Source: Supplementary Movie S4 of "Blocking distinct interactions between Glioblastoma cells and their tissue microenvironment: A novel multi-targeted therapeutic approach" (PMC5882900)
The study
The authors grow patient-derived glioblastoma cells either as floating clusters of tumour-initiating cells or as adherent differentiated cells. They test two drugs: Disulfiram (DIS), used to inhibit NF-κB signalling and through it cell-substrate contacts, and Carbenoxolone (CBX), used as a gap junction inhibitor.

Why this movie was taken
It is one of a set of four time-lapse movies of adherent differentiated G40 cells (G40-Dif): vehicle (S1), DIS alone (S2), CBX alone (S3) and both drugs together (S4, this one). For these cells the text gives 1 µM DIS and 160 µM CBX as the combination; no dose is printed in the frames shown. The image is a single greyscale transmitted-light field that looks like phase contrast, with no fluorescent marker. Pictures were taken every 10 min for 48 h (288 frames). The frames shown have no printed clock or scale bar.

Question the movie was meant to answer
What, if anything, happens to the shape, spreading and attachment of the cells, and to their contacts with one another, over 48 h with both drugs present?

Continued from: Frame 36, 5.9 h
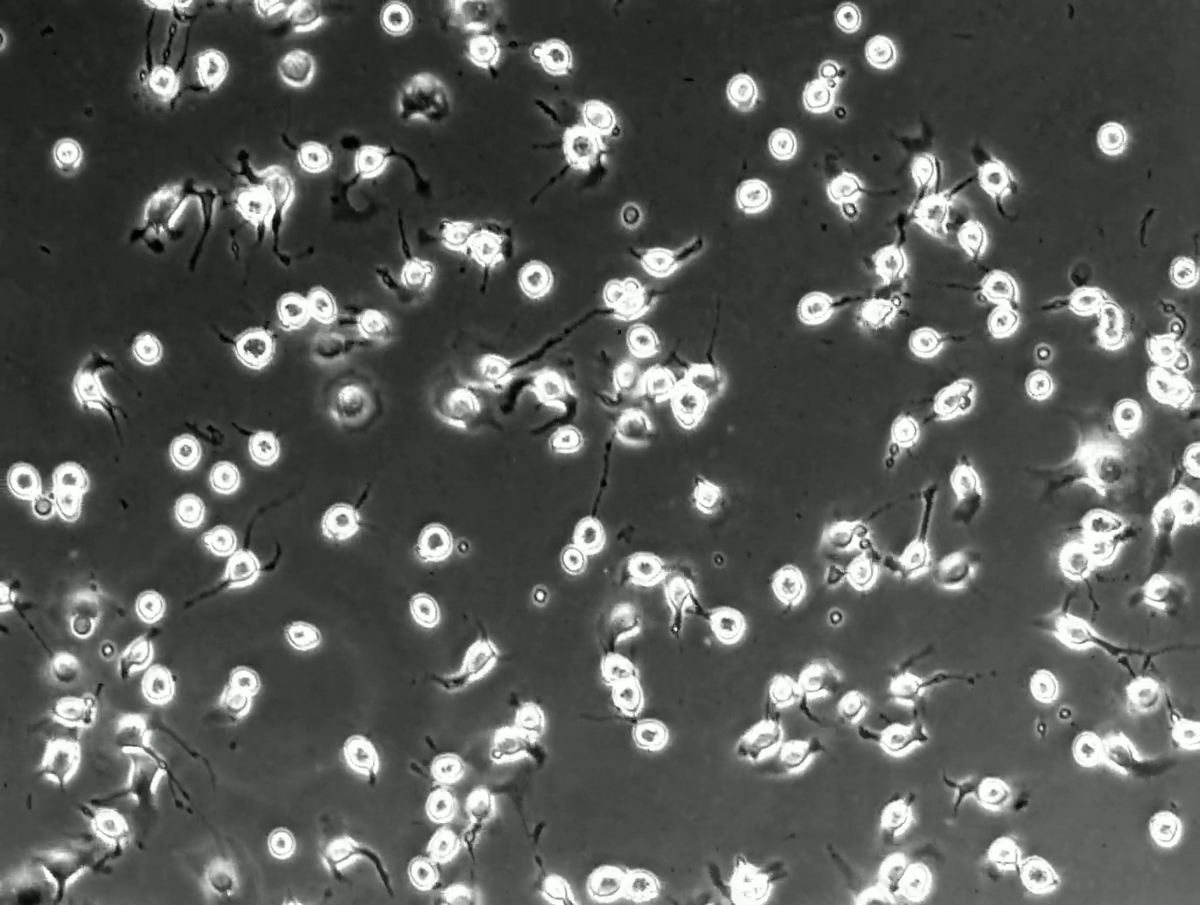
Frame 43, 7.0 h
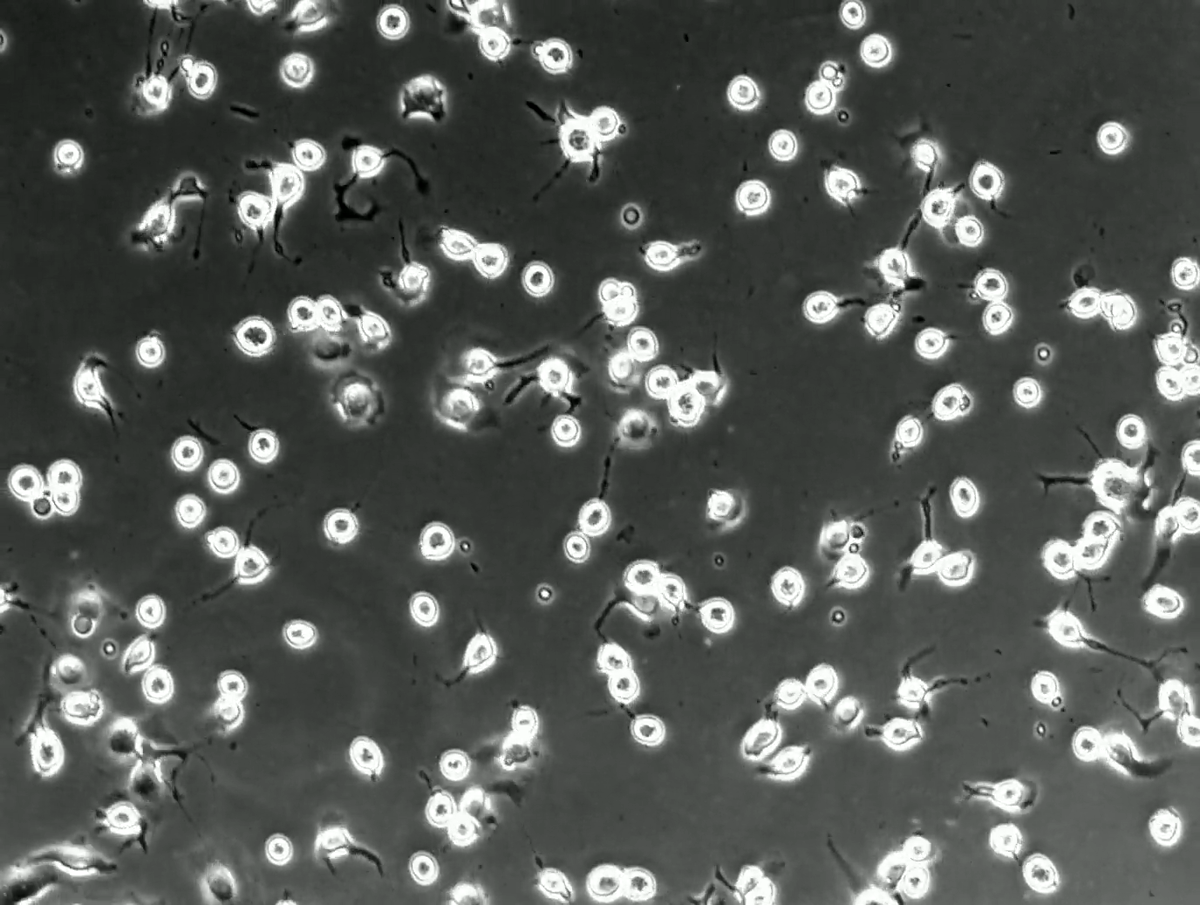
Late contraction now reaches the very large cell at the right. It draws its broad, blurred skirt into a thick body by about 6.7 h, leaving stiff, dark processes where adhesions probably still hold. Its delay suggests that a larger adhesive footprint takes longer to fail. Nearby, a tailed cell and a blurred one both round into ovals, by about 6.4 and 6.7 h. The isolated dull cell left of the centre also starts to change: by about 6.5 h its smooth round rim has drawn into corners between small dark feet. It was therefore probably a thinly spread, living cell rather than a swollen dead one.

The long cord into the central cluster parts by about 6.9 h, leaving stubs on both sides, while other cells gain contact: a dull cell brightens and presses against its arched neighbour. In the lower centre, one body packs against the cells above, stretching a curved tether toward the chain below. Tension thus keeps sorting neighbours into compact groups or separate discs.

A dull round cell near the top also becomes crisply refractile, again arguing against equating dullness with death. At lower left, a few cells remain long and low, so adhesion persists unevenly.

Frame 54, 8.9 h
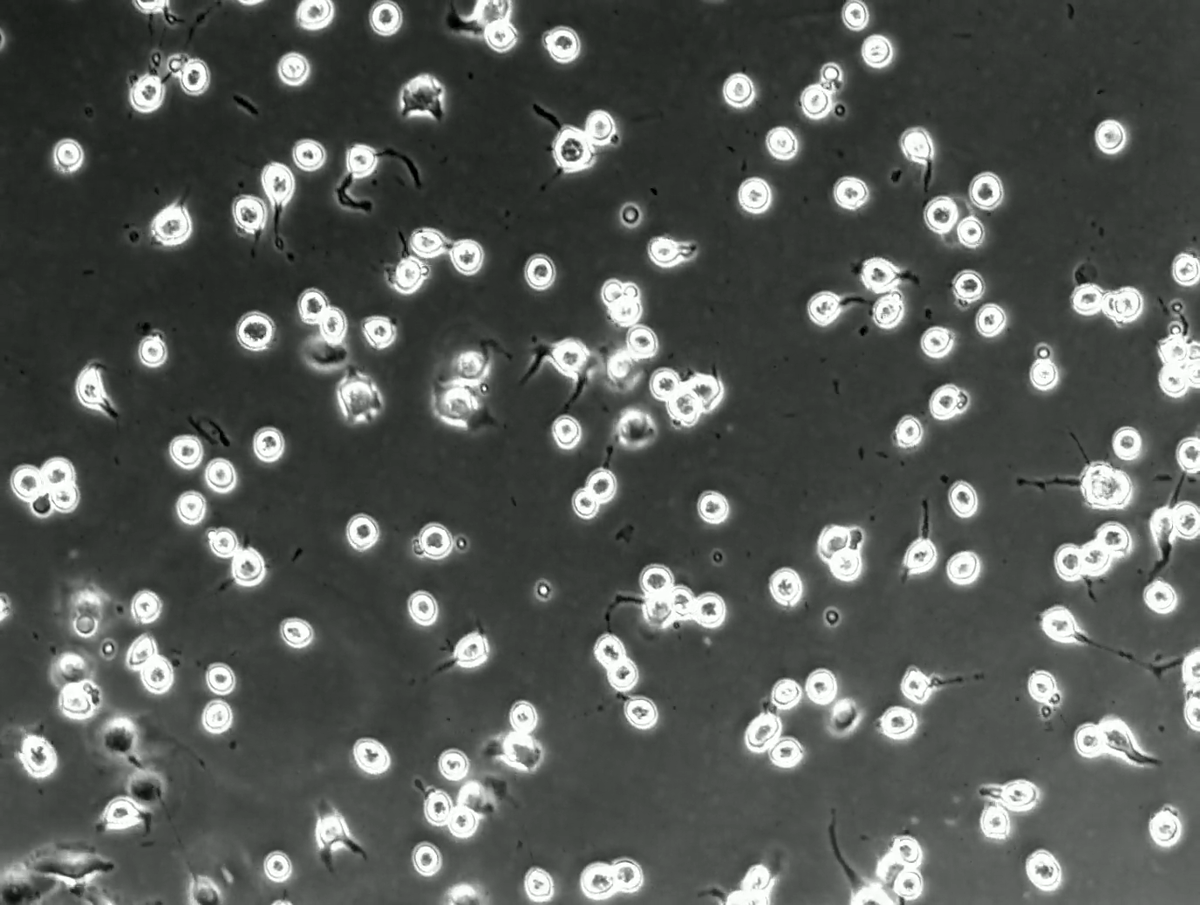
Cells keep shortening, but the links now fail in different ways. The tailed cell left of the central cluster was joined to its star-shaped neighbour by a thick process. By about 8.0 h that bridge is thin and kinked, and it parts by 8.5 h. A kinked bridge is probably slack, so local withdrawal or cytoskeletal collapse may have weakened it, not tension alone. The upper-right chain also breaks, leaving its middle cell a smooth disc.

Other links draw partners together: below the cluster, the joined pair moves steadily toward the dull cell as their tether shortens, probably by actomyosin contraction in a process anchored at its far end. Lower down, an outlying disc packs against its group. Two touching pairs come apart, so compaction does not guarantee adhesion.

The large right-hand cell is now a grainy ball still holding its left-hand process. A few skirted cells left of centre keep some spread, and no broad re-spreading appears.

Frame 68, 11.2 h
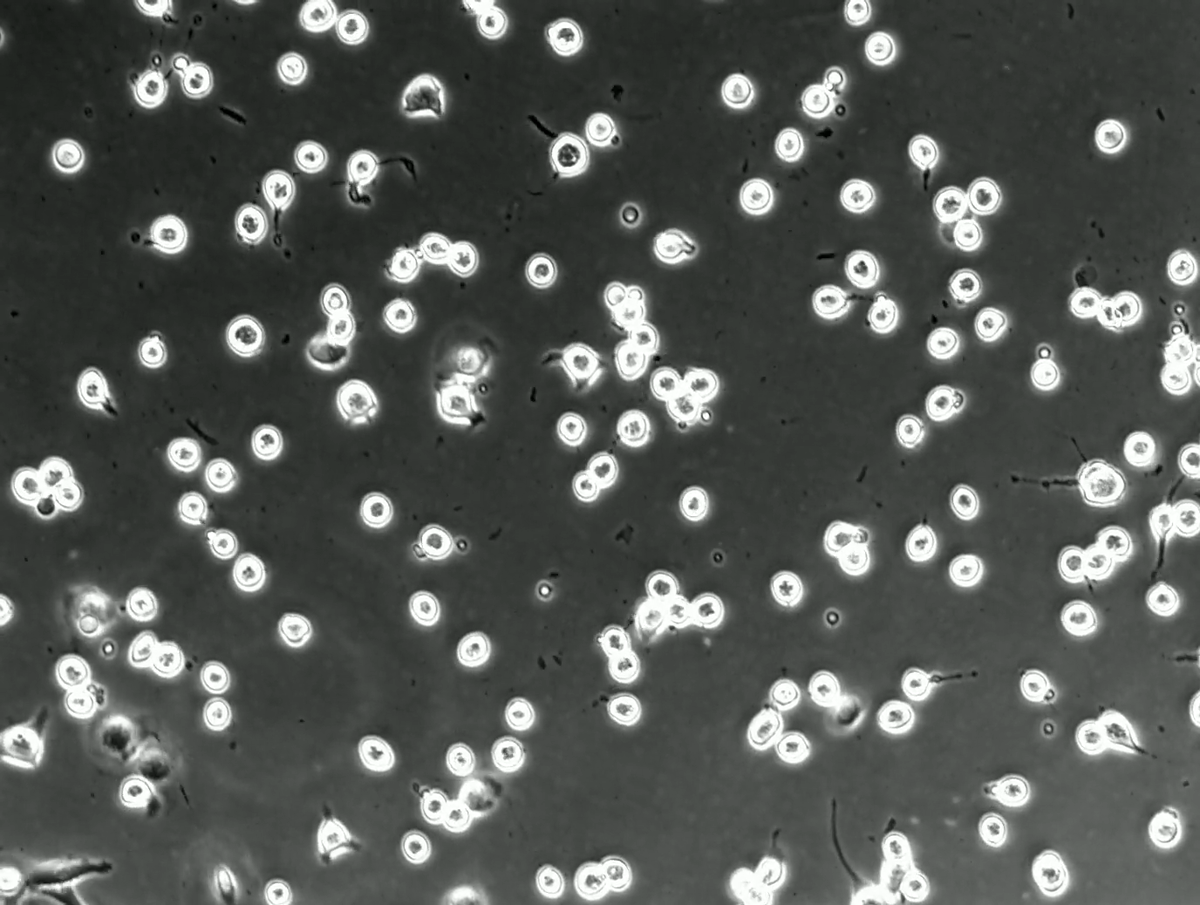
The surviving processes are now the main thing being lost, and most cells that still had one end as compact discs. At the right, the long cord from a tapered cell toward the cells at the field edge parts between about 9.7 and 10.0 h, and that cell rounds up. Left of the lower-centre group, a tailed cell becomes a disc by about 10.9 h. The star-shaped cell by the central cluster keeps only short stumps. Small dark rods turn up in changing places, probably process fragments that broke free rather than being fully reabsorbed.

Losing a tether does not separate bodies. The lower-centre group loses its curved tether by about 10.9 h, yet one member leans toward the joined pair below. Two blurred cells at the central cluster turn refractile, one packing against its neighbour by about 10.0 h, again arguing against dullness as death.

A few cells at lower left stay spread or angular, and the large right-hand cell still holds its process, so adhesion is not abolished.

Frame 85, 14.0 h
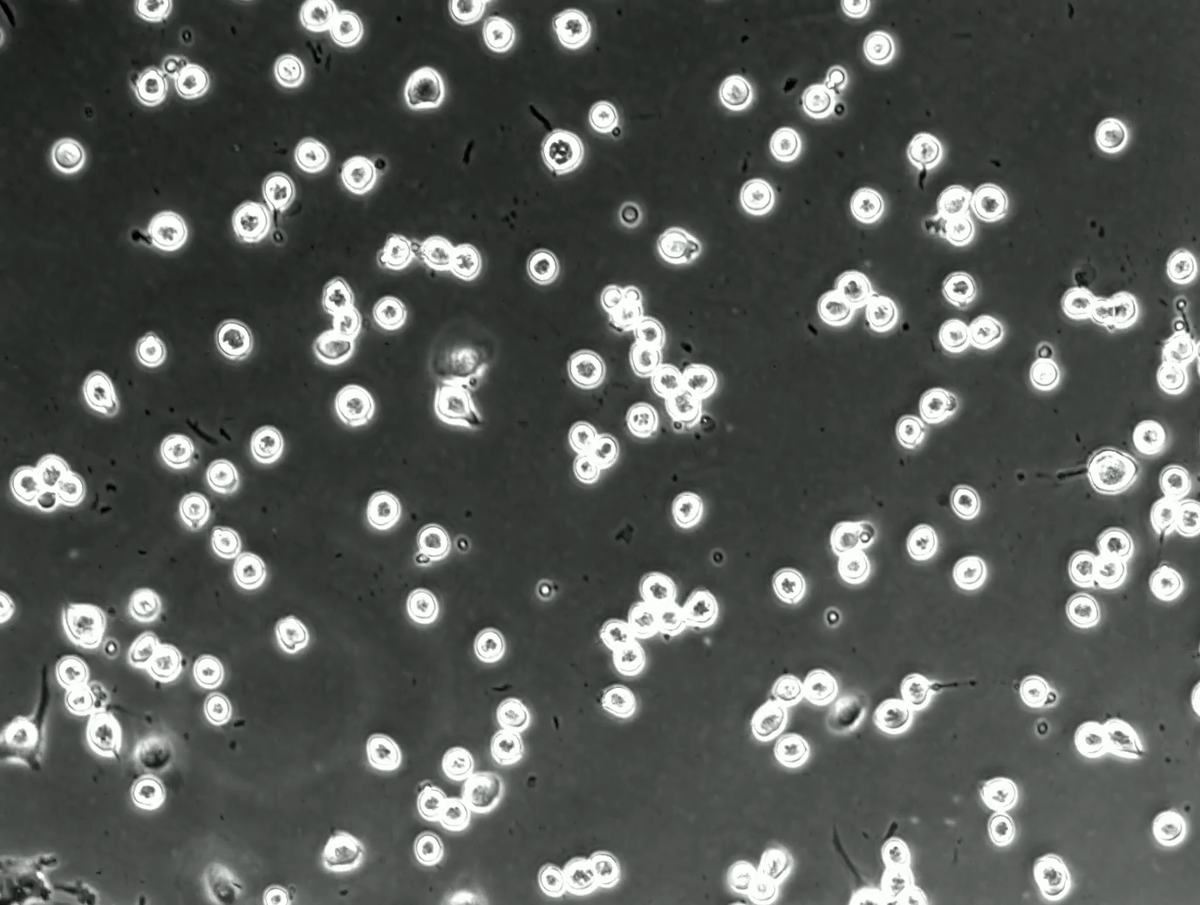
With most adhesions already released, the cells now gather into tighter clusters while the last processes shorten. Right of the central cluster, two cells linked by a thin process close up by 11.7 h and, with a third, form a touching trio by about 12.7 h, probably as the remaining process contracted. A disc also joins the pair below the central cluster by 14.0 h, without an obvious tether, so loosely held cells may drift or roll together and then stick. Contact can therefore form with both drugs present, though channel function remains unseen. Some neighbours still separate.

The star-shaped cell rounds up by about 12.2 h, and the large right-hand cell becomes a smoother disc with a shorter left process.

At the lower-left corner, dark fragments gather over and beside a spread cell from about 12.7 h. A dark, low body stays in place beneath them, so they may be pieces of its withdrawn edge or drifting process remnants that stuck, and the cell's breakdown is not shown. Nearby, two blurred cells turn refractile, while another cell's upper process lengthens by 14.0 h, perhaps by renewed protrusion.

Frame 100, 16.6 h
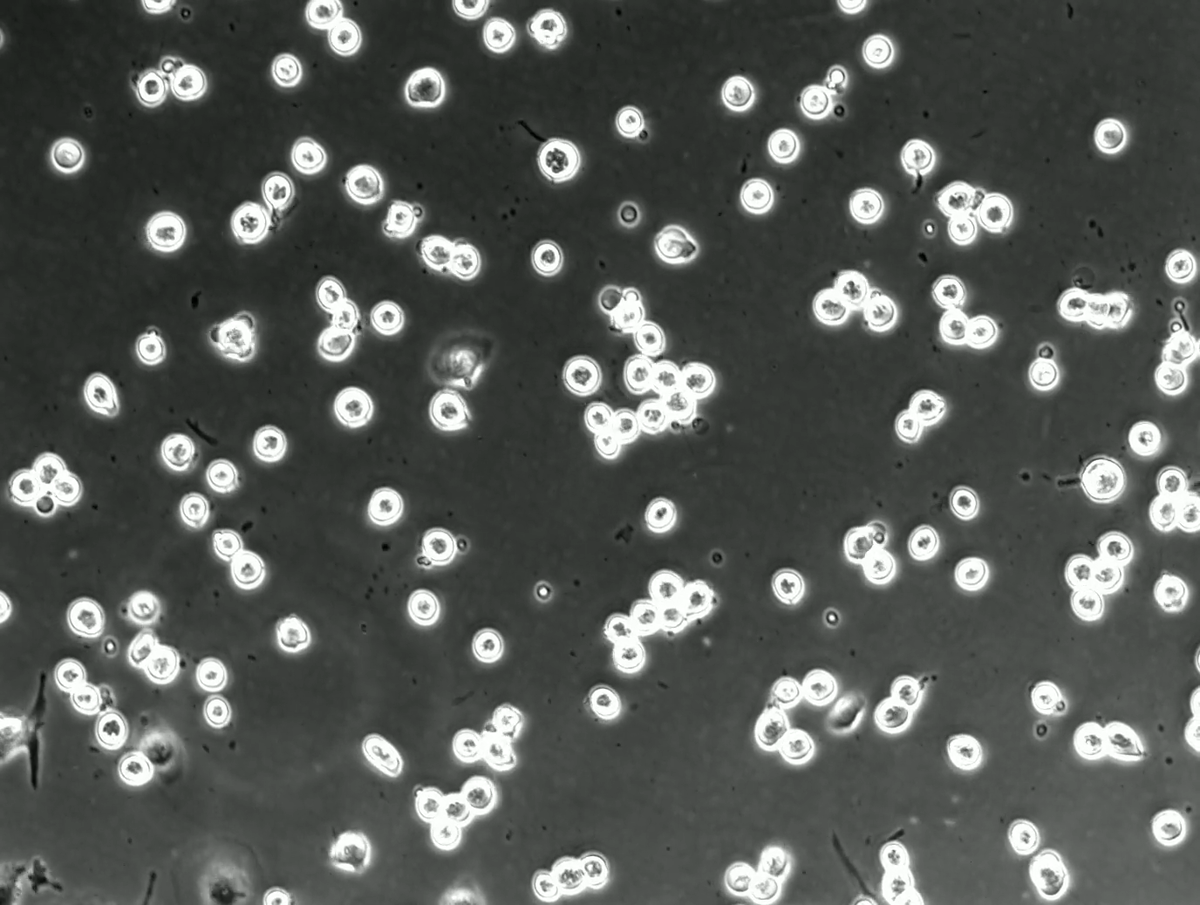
The cells now behave mostly as loosely held bodies that gather and stick rather than as spread, crawling cells. The trio below the central cluster and the disc beside it close up, joining the cluster by about 16.1-16.6 h. Discs also pack into groups in the lower centre and at the right. A touching pair right of centre pivots while staying in contact, suggesting that cell-cell adhesion outlasts substrate grip there. Convection or residual contraction could supply the movement. Contact remains reversible: near the lower right, two touching cells part between 14.0 and about 16 h; one drifts away without a visible process, while the other comes against a third disc.

The arched cell left of the cluster rounds up, and the tail in the lower right shortens to a stub. One cell below centre-left elongates by 15.7 h without a cleavage furrow, perhaps by changing shape or tipping on edge.

A disc at left is smooth at 16.4 h but grainy by 16.6 h, with thin, dark blisters lifting off its sides. That fits membrane separating from a failing cortex, an early sign of death, though blebbing cannot be excluded.

Adhesion is not wholly lost: a cell at the left edge still holds long processes, and near the bottom left another flattens by about 15-16 h around a dark centre, with a broad, thin rim.

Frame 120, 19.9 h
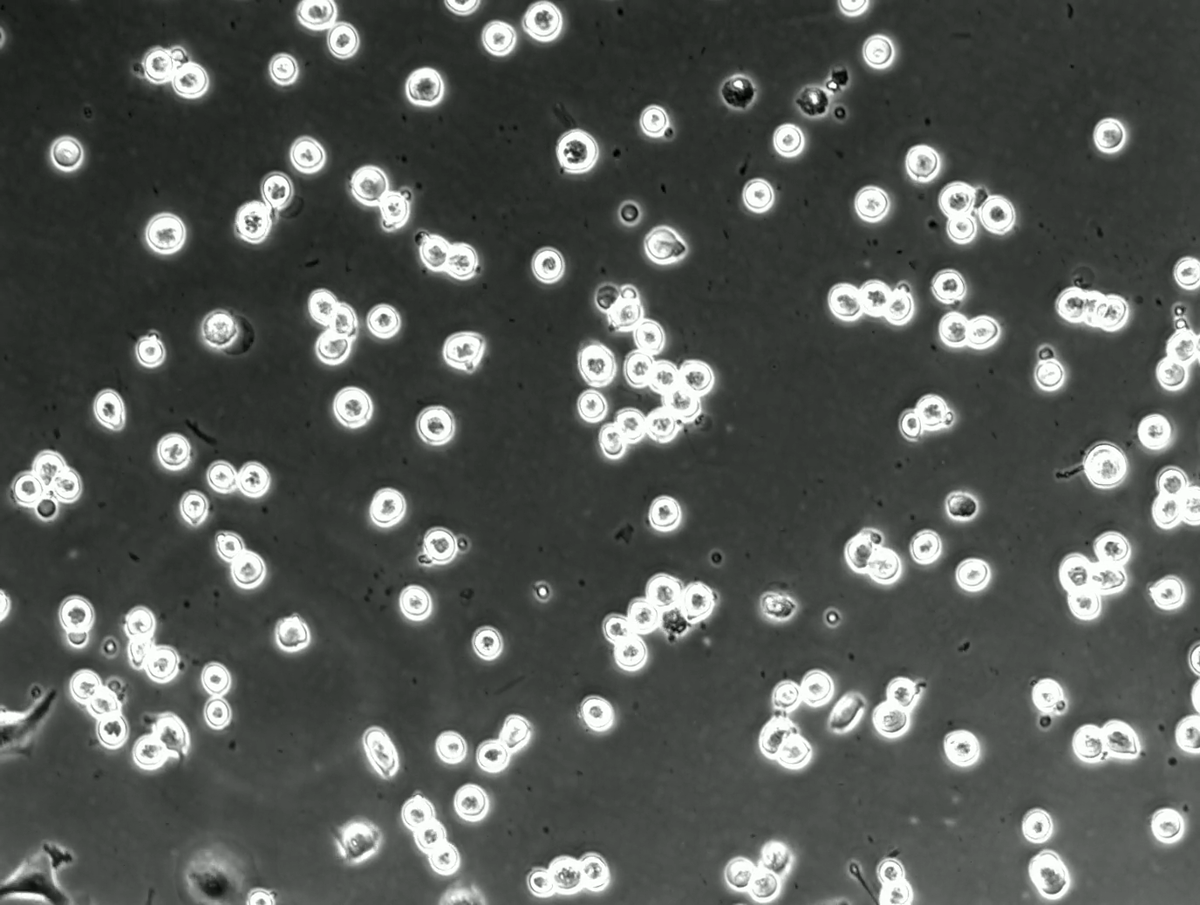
Some cells now probably cross from rounding into death, by at least two routes. The blistering disc at left becomes a grainy body between two large, thin balloons by 16.8 h, and one balloon persists for hours, as in lytic swelling. Others show no balloon: a single disc right of the lower-centre group turns dull and irregular by 17.1 h, and another farther right dulls by about 18.7 h. Two discs near the top then lose their bright halos, one by 19.4 h and the other by 19.9 h, ending as sharp, dark, grainy bodies, as does a lower-centre group member by 19.4 h. This abrupt loss of refractility fits membrane rupture and escape of dry mass; in other cell lines, swelling, rupture and a steep fall in cell mass mark lytic death (PMC6994697). A dye would be needed to prove it here. Most cells stay bright.

Late contraction also rounds up the broad blurred cell left of the central cluster. Contacts remain weak and reversible: the right-hand trio splits by 17.7 h, two members briefly touch another group, and all three realign by 19.4 h.

At the lower-left corner a spread, angular cell persists with a dark clump beside it, and the flat cell near the bottom edge keeps its broad rim, so a few cells still hold the substrate.

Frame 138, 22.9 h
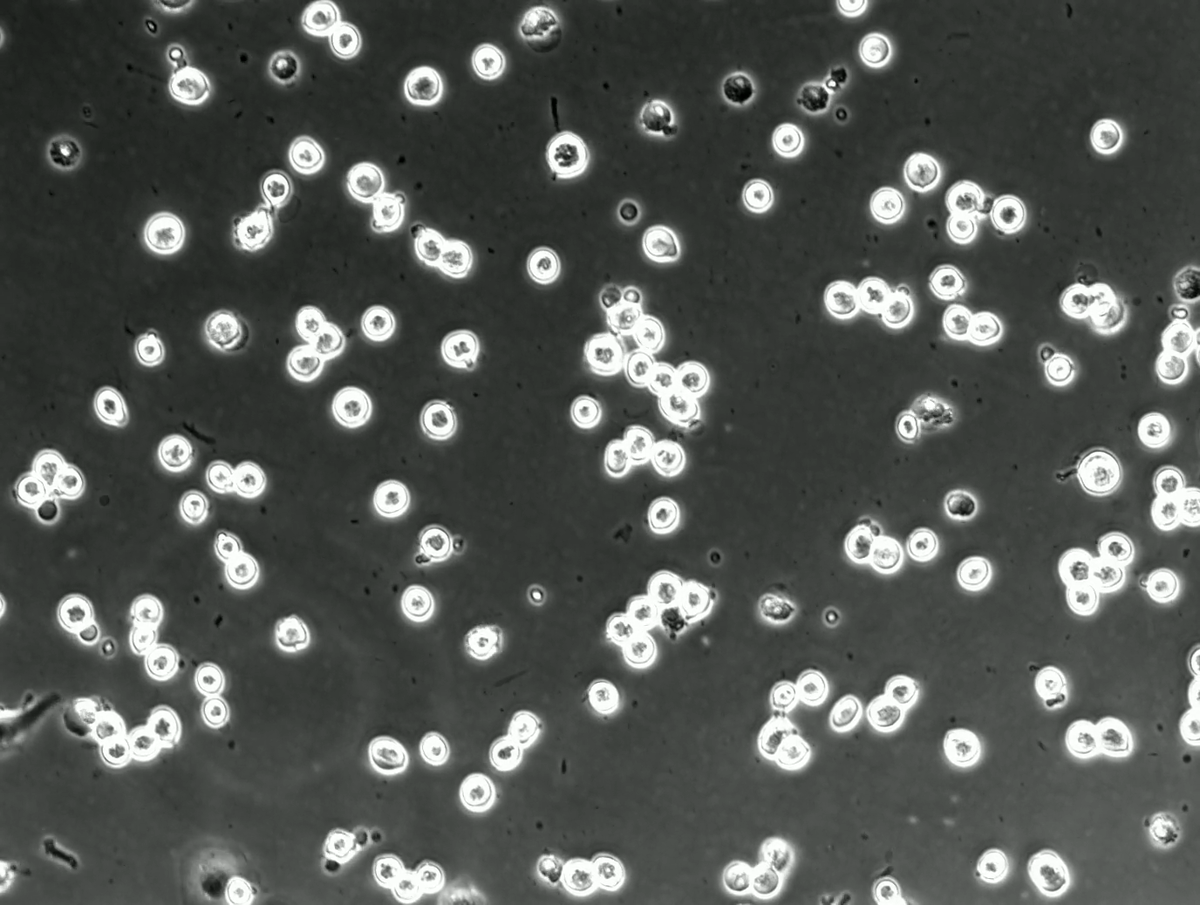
Death now spreads further through the rounded cells, apparently by more than one route. An isolated disc near the left edge and another near the top each keep a bright halo at 22.4 h and are dark and grainy by 22.9 h, too abrupt for gradual shrinkage and consistent with membrane rupture; one at the right edge darkens by about 20.9 h. Other cells bulge first: one of the upper-left pair swells into a lobed grey body by 20.4 h and drifts off, and a top cell does so by 22.4 h. A disc left of the lower-centre group changes its lobes repeatedly from 20.9 h yet stays bright. Such blebs need cortical contractility, as in early apoptosis, though sublethal blebbing remains possible. Most cells stay refractile.

The lower trio splits from the central cluster by 21.4 h, while another disc joins its upper part, so contacts still exchange. The spread lower-left corner cell withdraws, leaving a dark rod, as substrate grip dwindles further.

